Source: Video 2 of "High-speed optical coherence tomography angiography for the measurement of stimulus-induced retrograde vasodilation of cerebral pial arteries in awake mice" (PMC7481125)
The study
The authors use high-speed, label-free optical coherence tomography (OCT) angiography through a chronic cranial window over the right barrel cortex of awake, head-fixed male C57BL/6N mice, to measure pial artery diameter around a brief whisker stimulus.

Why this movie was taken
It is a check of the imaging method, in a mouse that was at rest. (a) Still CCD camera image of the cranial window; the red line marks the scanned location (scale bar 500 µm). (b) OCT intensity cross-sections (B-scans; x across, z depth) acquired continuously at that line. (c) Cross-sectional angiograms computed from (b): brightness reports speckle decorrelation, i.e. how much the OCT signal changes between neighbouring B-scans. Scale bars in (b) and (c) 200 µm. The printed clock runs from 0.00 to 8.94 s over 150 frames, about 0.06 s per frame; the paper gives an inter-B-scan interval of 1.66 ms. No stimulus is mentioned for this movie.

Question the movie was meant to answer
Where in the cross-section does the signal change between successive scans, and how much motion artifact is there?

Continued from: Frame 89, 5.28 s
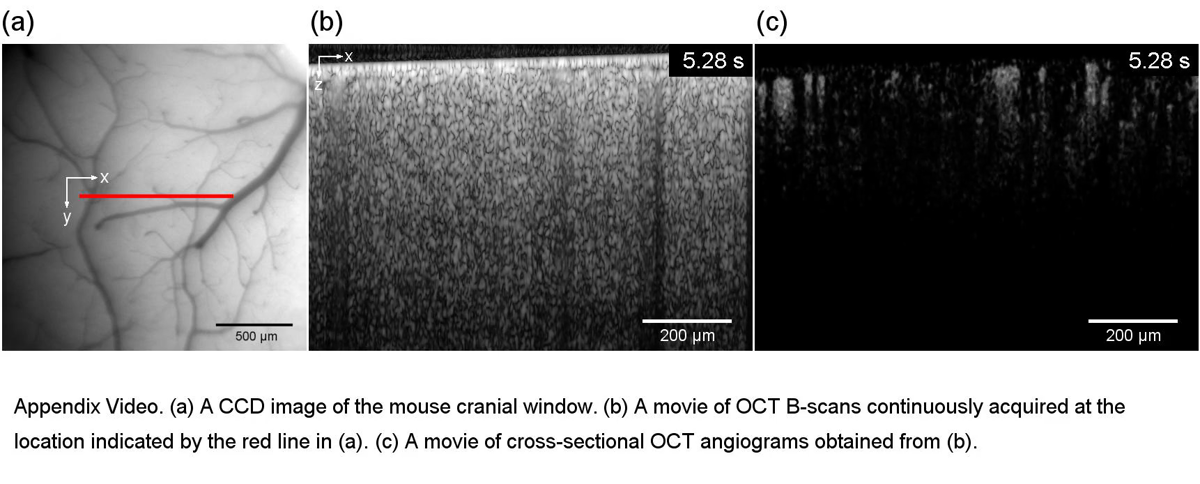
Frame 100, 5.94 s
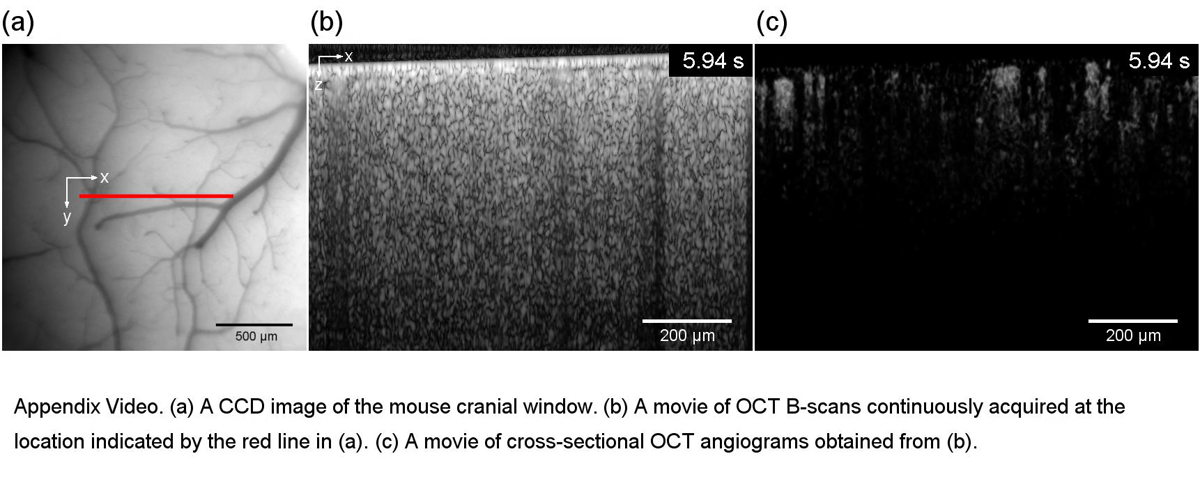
Blood keeps passing through the same surface vessels over these 0.66 s, with no change in calibre visible by eye. The mid-line vessel, its narrow neighbour and the right-hand pair renew their grain within fixed edges, and the arachnoid surface stays level. The thinning of tissue decorrelation lasts through this whole interval, about 9% below average, so it is a slow state rather than frame-to-frame flicker. It may reflect slightly less tissue movement or slower capillary flow. Averaged over these frames, the left-end vessel also measures about 2 µm narrower than at the start, near 5% of its width. That is smaller than one speckle grain and may not be a true change of calibre.

The mid-line vessel is brightest in a compact cap about as deep as it is wide, and fades into a ragged tail beneath. A roughly round lumen would give that cap, with light scattered repeatedly by red cells probably adding the tail. Width is therefore the safer measure of diameter here.

The ledge beside the pair keeps its corner through 5.94 s, and the first deep spot is weak for most of the interval but visible again at 5.94 s.

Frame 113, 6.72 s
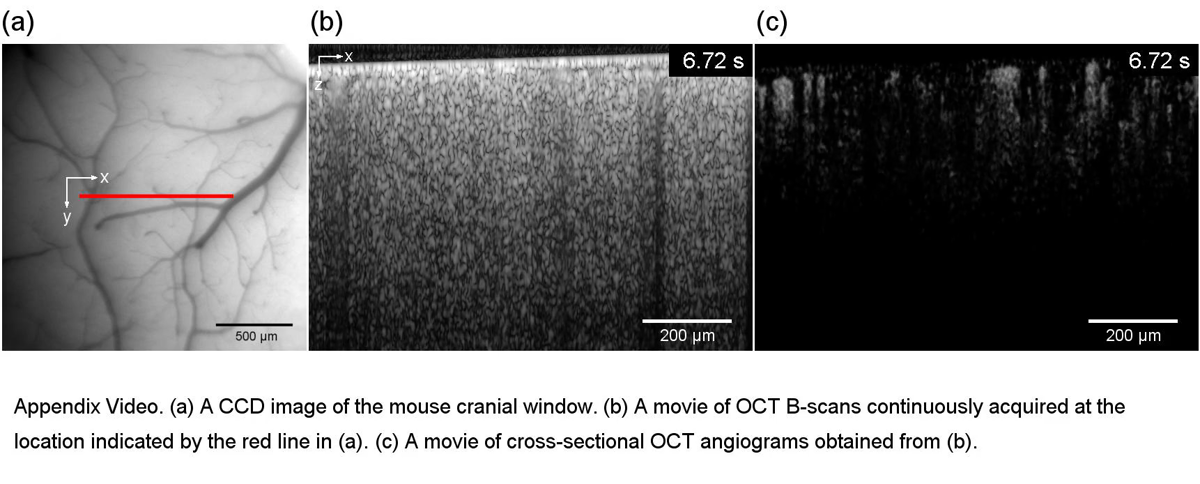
Blood keeps passing through the same surface vessels over these 0.78 s. Tissue decorrelation climbs back from its dip, reaching about its usual level by 6.5–6.7 s, so whatever lowered it lasted about one and a half seconds. The left-end vessel still averages about 2 µm narrower than at the start, a change too small to see in single frames. The ledge beside the right-hand pair keeps its outline, including while the tissue was quietest, which fits local flow better than tissue movement.

One contrast between vessels is informative. The intensity scan is darkest and most sharply shadowed beneath the deeper, narrower core of the right-hand pair, about 17 µm wide, with only a mild shadow beneath the much wider mid-line vessel. Attenuation depends on how much blood the light crosses in depth, so this core probably presents a longer column of red cells, perhaps as a vessel begins to dive. Different red-cell density or orientation could also contribute. Almost no decorrelation tail follows beneath it, probably because too little light returns from there.

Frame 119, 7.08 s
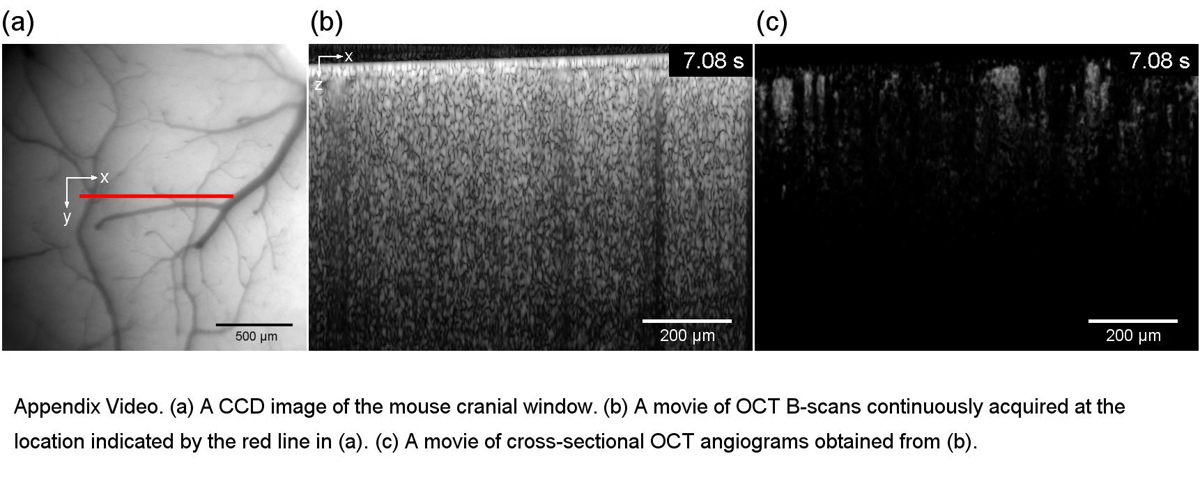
Blood keeps passing through the same surface vessels over these 0.36 s. The left-end vessel with its two narrow neighbours, the mid-line vessel and the right-hand pair renew their speckle within edges that look unchanged, and the brain makes no movement large enough to light up the parenchyma.

The deep spot left of the mid-line vessel is compact and strong at 6.84–7.02 s, then weakens at 7.08 s while that vessel stays bright. It faded during the dip in tissue decorrelation and has regained strength as the tissue recovered, so part of its variation is shared with the surrounding tissue. Slight tissue movement acting on a bright scatterer would do that, as would a capillary sharing a wider change in flow. The ledge beside the pair, clear at 6.90–7.02 s, did not follow the dip, which makes local flow the better reading there.

The large vessel near the line's right end in the camera image probably enters the scan only at its very edge, where a strip of strong decorrelation about 20 µm wide sits above tissue that looks about half as bright as its surroundings.

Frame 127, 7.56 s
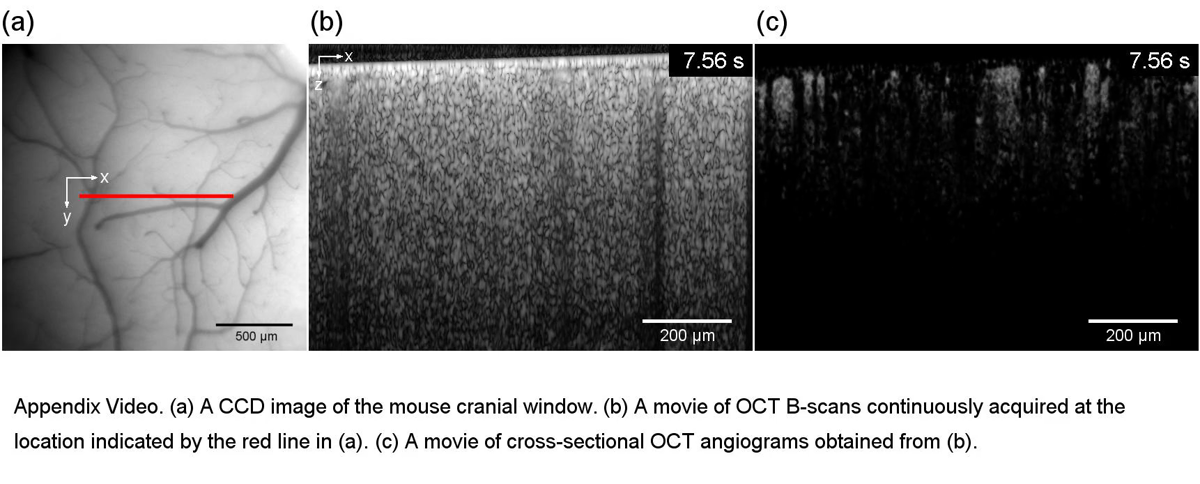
Blood keeps passing through the same surface vessels over this half second, and none visibly changes calibre. The mid-line vessel and the right-hand pair keep their edges and stay about 200 µm apart, so the tissue between them neither stretches nor shifts visibly. In other awake-mouse work, even brief twitches or postural adjustments drive robust changes in cortical blood volume (PMC8802326), and body movement often displaces the brain. The parenchyma has shown no burst of decorrelation so far, which fits an animal sitting quietly. Small whisker movements could still have gone undetected.

The ledge beside the pair is outlined in place from 7.38 to 7.56 s, and the deep spot left of the mid-line vessel is strong throughout, up to 7.56 s, at a time when tissue decorrelation is also a little above average. The spot again goes with the tissue around it, whereas the ledge holds whether the tissue is quiet or not.

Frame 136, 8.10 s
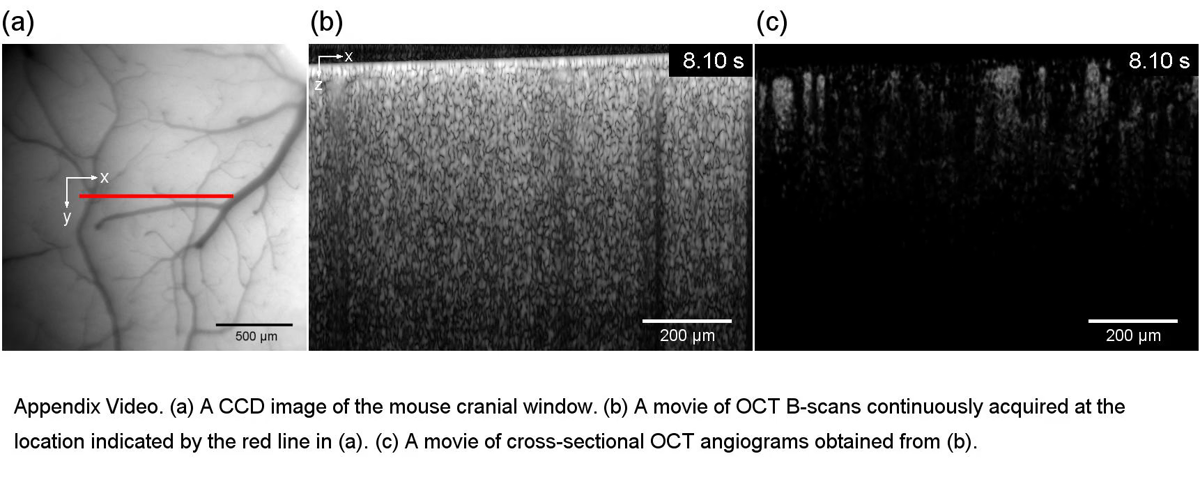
Blood keeps passing through the same surface vessels over this half second, with no visible change in their width and no burst of decorrelation in the parenchyma, so brain position does not visibly shift. The tissue's alternation continues, with its brightest frame of the recording so far at 7.74 s, still only about 17% above average. About four-fifths of a 0.1 Hz vasomotor cycle has now passed. The left-end vessel's averaged width has come back by about 1 µm of the 2 µm it lost, which could be a faint slow change of tone if it is an artery, or an effect of the speckle at its edge.

Beneath the mid-line vessel the signal thins at 7.80 s and is fuller again by 7.92–8.04 s, while the compact cap stays bright and equally wide. A real lumen would hardly lose and regain its lower part that fast, so this weakly supports the tail being multiply scattered light, although the change is close to ordinary flicker.

The ledge beside the right-hand pair is again outlined in place at 7.80 s and at 8.04–8.10 s, in keeping with a small perfused vessel there.

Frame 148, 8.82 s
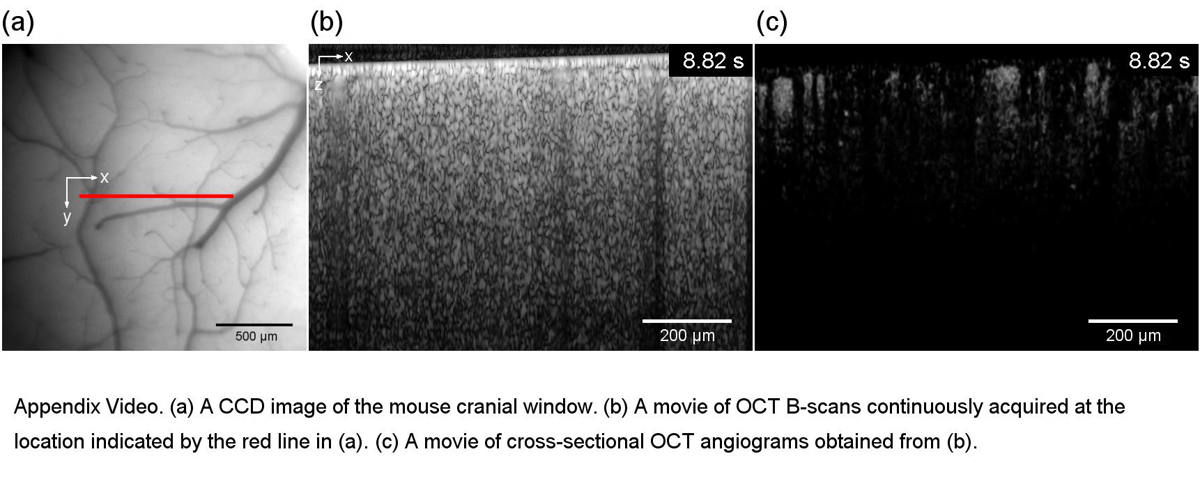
Blood keeps passing through the same surface vessels over these 0.72 s. The mid-line vessel, its narrow neighbour and the right-hand pair renew their grain within edges that look unchanged, and the parenchyma never flashes, so brain position again shows no visible shift.

Near the end of the recording, the strongest scan-to-scan change still sits where blood moves, with no obvious motion burst. That gives a quiet baseline. In awake mouse barrel cortex, penetrating arterioles reach an early peak of dilation within the first 5 s of whisker stimulation (PMC9780254), so a sizeable response should stand out, although under one 0.1 Hz cycle has been sampled.

The ledge beside the pair and the first deep spot left of the mid-line vessel keep returning in place, but place alone is weak evidence: still tissue also keeps its speckle in place, so slight jitter could repeatedly light the same bright scatterer. That fits the spot, which rises and falls with the tissue, better than the ledge, which does not. A small perfused vessel therefore remains likely at the ledge and unproven at the spot.

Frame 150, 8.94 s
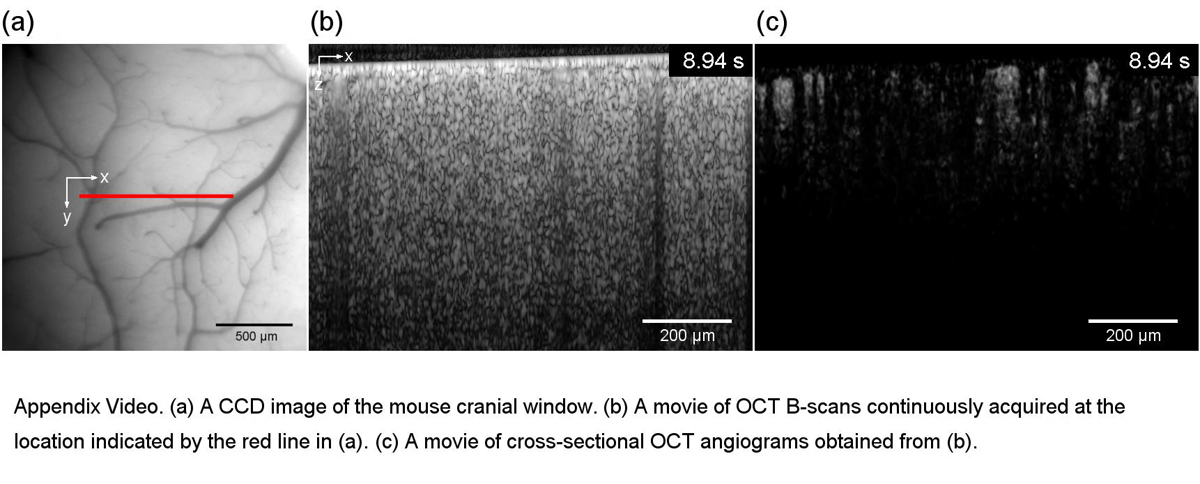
Blood is still passing through the same surface vessels in the last 0.12 s, and neither their width nor the arachnoid surface visibly changes. The mid-line vessel, its narrow neighbour and the right-hand pair renew their grain within fixed edges. The deep spot left of the mid-line vessel is stronger at 8.94 s and the ledge beside the pair keeps its corner, both within their usual fluctuation.

Across the whole recording, the strongest scan-to-scan change stays where red cells move, plus the probable scattering tails beneath. The parenchyma shows no motion burst in the displayed frames, only a small rhythmic flicker of about ±5% and one slow dip, and its speckle stays within about 0.5 µm. A resting mouse's brain moves too little between scans to hide these vessels.

Nothing here identifies which vessels are arteries, so stable edges are not a measure of arterial tone. They show that no vessel, artery or vein, changed calibre by an amount visible in single frames; the left-end vessel's averaged change of about 5% is near the limit, and pulse-linked changes in diameter remain untested.

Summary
Pial vessels carry blood across the cortical surface. Arterial muscle sets how much enters, and penetrating vessels connect this network to the tissue below. Moving red cells reshuffle the OCT speckle between scans, while still tissue keeps it, so decorrelation marks flow. From 0.00 to 8.94 s, blood kept moving through the same vessels in the subarachnoid space: one about 43 µm wide with narrow neighbours at the left end, one about 57 µm wide past the middle, and a close pair further right. Their grain renewed constantly within edges that looked unchanged, as 0.00, 4.50 and 8.94 s show. The parenchyma stayed mostly dark, which fits a quiet animal, but it flickered by about ±5% in a steady rhythm, and its decorrelation dipped by about a tenth between roughly 5.1 and 6.4 s before recovering. No vessel changed calibre visibly. In averages over 0.9 s, where a sustained 5% change could be detected, the left-end vessel narrowed by about 2 µm (5%) by 5.4–7.1 s and partly recovered; that is less than one speckle grain and may not be real. Arteries cannot be told from veins, saturation could hide changes in flow speed, and the recording covers less than one 0.1 Hz vasomotor cycle.

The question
The movie answers the question clearly for large superficial vessels and partly for the rest. The strongest change lies in the surface vessels, with streaks beneath that are probably multiply scattered light; 0.00, 2.70, 4.50, 7.08 and 8.94 s show the same layout. The left-end patch matches a vessel in the camera image, and the line's right end probably clips the edge of the large vessel there. Motion artifact is low but not absent. No displayed frame shows a section-wide flash, and the brightest tissue frame (7.74 s) is only about 17% above average. The tissue's speckle stays within about 0.5 µm throughout, with a sideways sway of about 0.05 µm near 2 Hz that is probably breathing. The faint parenchymal flicker probably follows the heartbeat, through tissue jitter, capillary flow or both. About 5,400 scans fit into this time but only 150 frames are shown, so brief motion could be missed. Rest does not test motion during whisker stimulation.

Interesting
First, tissue decorrelation repeats about every 0.15 s (6.6 Hz) from start to end, drifting slightly in rate, while the large vessels show almost none of it. A heartbeat near 10 per second, sampled once every 0.06 s, would fold to exactly this rhythm; a true rate near 6.6 per second is the alternative. OCT decorrelation pulses with the heart in vessel-free human skin too (PMC7490763). I am fairly sure the rhythm is real and moderately sure it is cardiac. The full 1.66 ms series with a pulse recording would test this.

Second, two small sites behave differently. A spot roughly 0.14 mm deep, left of the mid-line vessel, rises and falls with the surrounding tissue, so a bright scatterer moved by slight jitter is as likely as a capillary. A horizontal ledge at about 0.16 mm beside the right-hand pair (clear at 4.50 and 7.08 s, briefly lost at 4.80 s) does not follow the tissue and held its outline during the dip. I am moderately sure that it is a small perfused vessel running briefly within the scan plane. Two-photon imaging of labelled plasma at both sites would test this.

Third, the sharpest intensity shadow lies beneath the deeper, narrower core of the pair, not beneath the wider mid-line vessel. That vessel may begin to dive, giving the light a longer path through blood. I have low to moderate confidence, since red-cell density or orientation could also explain it. Doppler OCT and neighbouring cross-sections would show direction and course.

